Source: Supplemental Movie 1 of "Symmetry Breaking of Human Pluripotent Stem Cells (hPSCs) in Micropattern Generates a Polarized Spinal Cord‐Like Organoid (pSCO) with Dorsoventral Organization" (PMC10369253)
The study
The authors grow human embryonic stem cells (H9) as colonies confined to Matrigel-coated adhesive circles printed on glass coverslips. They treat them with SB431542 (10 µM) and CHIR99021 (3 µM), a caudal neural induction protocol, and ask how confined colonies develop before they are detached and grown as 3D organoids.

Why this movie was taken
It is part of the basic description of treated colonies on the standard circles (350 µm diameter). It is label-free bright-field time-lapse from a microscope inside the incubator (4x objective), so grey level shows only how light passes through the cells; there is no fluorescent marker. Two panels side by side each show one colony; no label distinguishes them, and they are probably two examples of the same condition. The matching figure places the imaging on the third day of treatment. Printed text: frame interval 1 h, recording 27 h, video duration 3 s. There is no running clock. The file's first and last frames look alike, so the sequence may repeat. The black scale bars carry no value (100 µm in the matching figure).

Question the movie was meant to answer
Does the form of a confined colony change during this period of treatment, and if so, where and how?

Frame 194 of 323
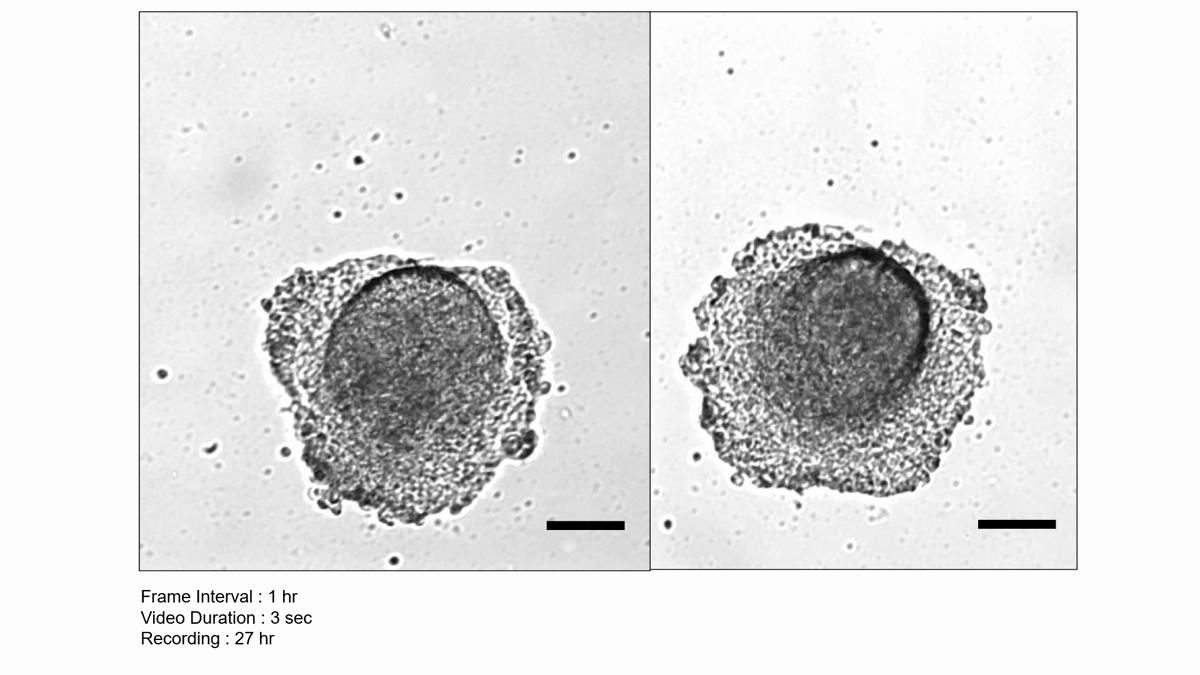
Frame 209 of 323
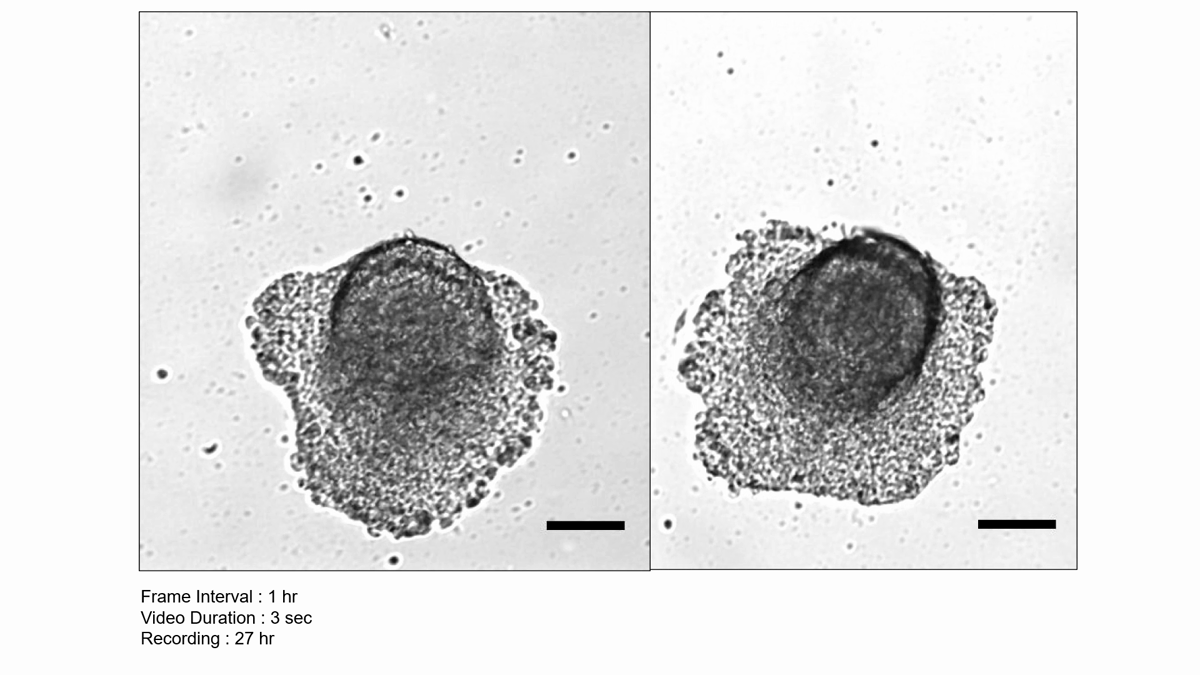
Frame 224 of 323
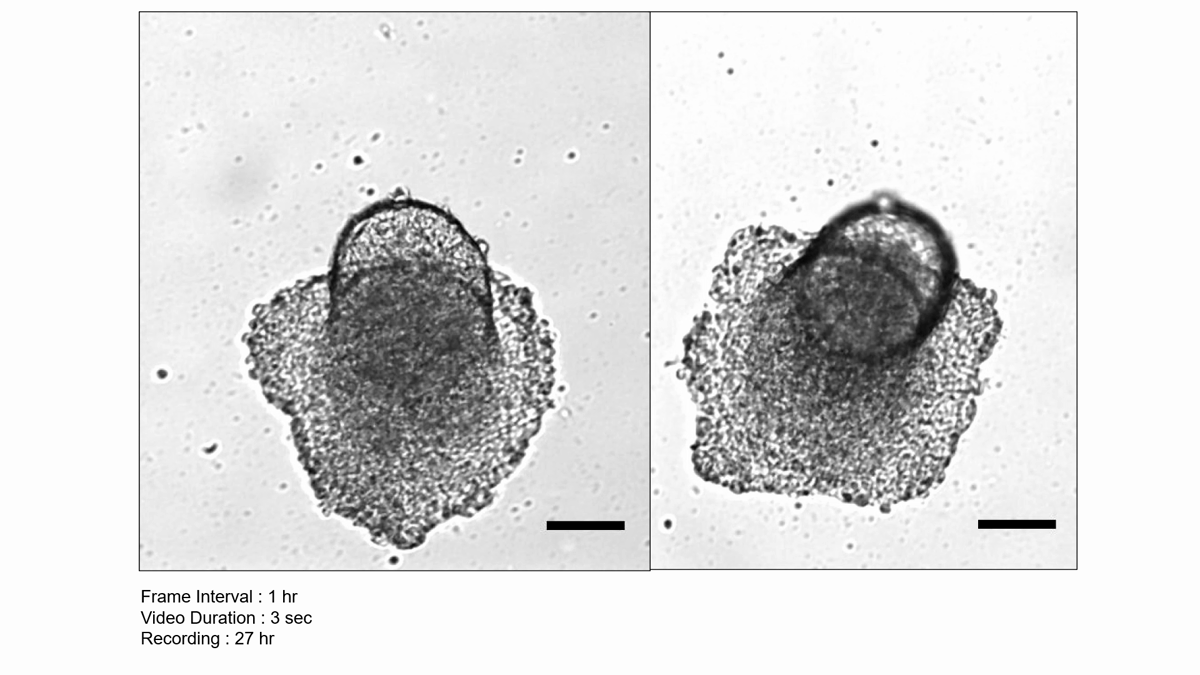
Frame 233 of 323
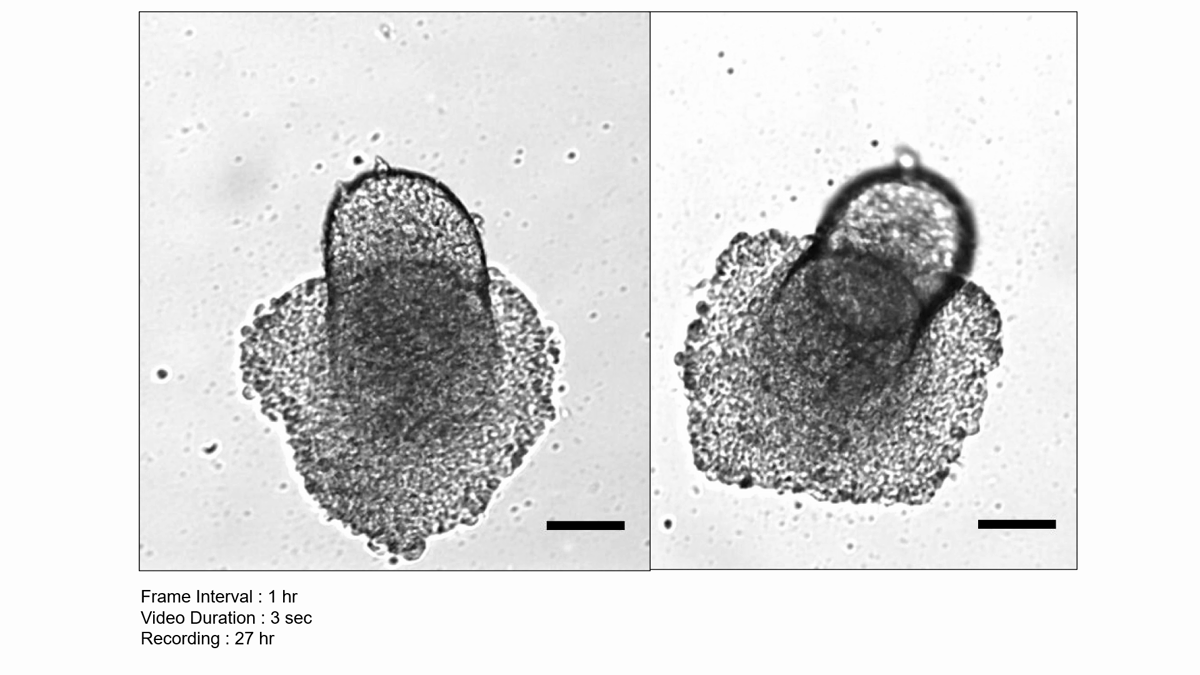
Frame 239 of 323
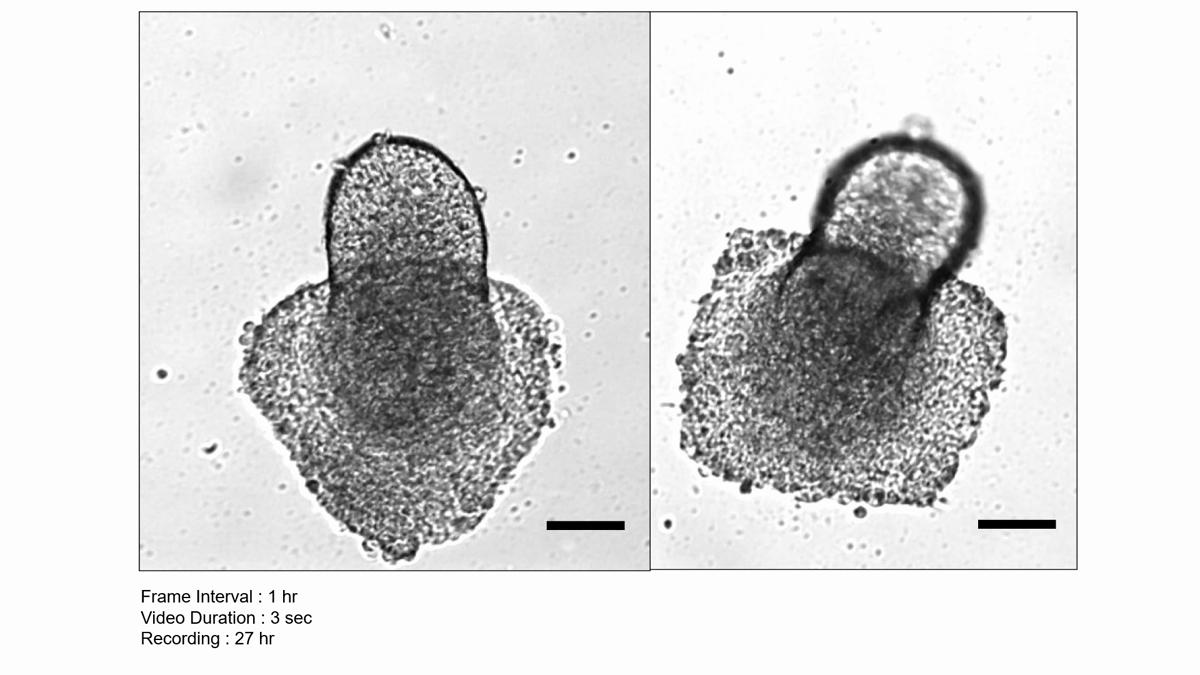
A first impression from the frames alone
A thin, branched, cell-like object separates from the rim and moves off over nominally non-adhesive glass. Seen: a slender object lies just off the rim at 208-211, looks branched at 214, shifts along and away from the colony by 216, and is out of view by 219. The shift is very roughly 90-100 µm over about 3 h if the bar is 100 µm. Nearby particles on the glass stay put, so it is not field drift. Established: Wnt activation can produce motile mesodermal or neural-crest-like cells in human pluripotent cultures. Inference: a marginal cell may have undergone an epithelial-to-mesenchymal change and left the island while the centre stayed epithelial. It would be a different fate or behaviour at the edge, and a sign that confinement leaks. A drifting fibre or shed strand remains a serious alternative.

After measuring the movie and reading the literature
Spindle-shaped object briefly beside one colony's rim
In one of two stem-cell colonies filmed, a spindle-shaped, branching object, probably a living edge cell, was seen beside the rim for about three hours; its identity and any real departure from the colony are untested.

What cannot be tested comes first: there is no nucleus, no marker, no untreated time-lapse and only hourly sampling, so the object's identity, its cause and its fate remain open.

On day three of caudal induction the colony centre rises into a finger-like protrusion above a ragged ring of edge cells. Beside the right colony's ring, one object is seen over four hourly pictures: a process at the rim (208), a separate spindle of about 54 x 10 µm (211), two fine strands (214), then a thicker body with processes cut by the panel border (217); it is gone at 220. Drift is at most about 0.4 px. If one object, it shifted about 86 µm in two hours, mostly along the rim and only 19 px outward. That it 'moved off' over the glass is not shown.

The count is one event in one of two colonies. The same test finds the object in 3 of 27 right-panel frames and no such object in 27 left-panel frames, although spindles pasted beside the left rim were recovered 24/24 and 21/24; faint strands were not (0/24), so fine processes could have been missed there.

Is it a living cell? Probably. Its form changes, and in Movie 8, with the same treatment, branched or spindle rim cells are seen by eye in both larger colonies. Thus 3 of 4 attached colonies show rim processes, unmeasured, and none has a proven emigrant. A drifting strand remains possible.

Why? Inference only. The paper reports that edge T-positive cells lose tight junctions and express Slug, and reads edge traction as a tendency to migrate out. Its Fig. S1B shows unpatterned treated colonies dispersing by days two to three. Against a simple link, the strongest Slug in Fig. 1E lies inside the outermost rim. Leaking confinement is a weak claim, as the Methods mention no blocking of the bare glass.

The nearest opened paper, PMC4428054, already reports T-positive peripheral cells of human colonies on Matrigel islands migrating out about 150 µm and returning, with different inducers. What is left as new is at most one unlabelled instance under SB/CHIR. The conditional speed, about 43 µm/h, is unremarkable beside 36-60 µm/h in mouse stem cells.

Verdict: a real, small event, probably known edge-cell motility; emigration and EMT of this object are not shown. Ten-minute imaging of uncropped fields with nuclear and T or Slug labels, with and without CHIR, would settle it.

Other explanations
Drifting fibre or shed strand, about 0.15: permitted by hourly sampling, the sudden loss at 220 and absence in the left colony; against it are form changes, the rim process at 208 and similar rim cells in Movie 8. Dying cell or debris, about 0.08: usually round, not branched. Display or codec artefact, below 0.02. These and the living-cell reading sum to about 1. Separate issue: different objects or several rim cells in successive images, about 0.3; this would void the 43 µm/h. Within the living-cell reading: ordinary edge motility without EMT, about 0.2; neural-crest emigrant, about 0.03 (SOX10/Slug crest cells reported later, in organoids); contaminating cell, about 0.02 (no feeders mentioned).

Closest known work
PMC4428054 (opened, passages): T+ peripheral cells of micropatterned hPSC colonies on Matrigel islands become motile, migrate out about 150 µm, then turn inward; negligible without induction. Same: confined human colony, T+ edge, outward excursion. Different: Activin/BMP4/FGF2, Pluronic-blocked surround, 20-min imaging. Left as new: at most one unlabelled instance under SB/CHIR. PMC4171571 (opened, passages): mouse ESCs with Activin/CHIR undergo EMT and migrate at tens of µm/h; SB431542 suppressed Bra there, unlike edge T here, so it is an imperfect match. PMC10369253 (source, opened, passages): edge EMT marker and outward tendency, same protocol. PMC5561212 (not opened; search entry only): related assay.

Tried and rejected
Against my reading: left colony 0 of 27 frames. A first left-panel detector failed its positive control, 0 of 18 recovered, so its null was discarded and the test rebuilt. The rebuilt one cannot see faint strands on the left (0/24). At threshold 15 the left panel gives many unverified hits, and at 45 hits in 3 left frames (190, 193, 241) and extra right ones (178, 193), probably rim fragments; these thresholds were not used. The right-panel implant control allowed only 2 placements, so it is weak; there the real object serves as control. The first drift scan failed late in the movie and was dropped. A check's weak specks along the lower edge prevent any claim of a rise with time. Field drift rejected. Repeat playback is not replication. No fibre seen at this place at 205 or earlier.

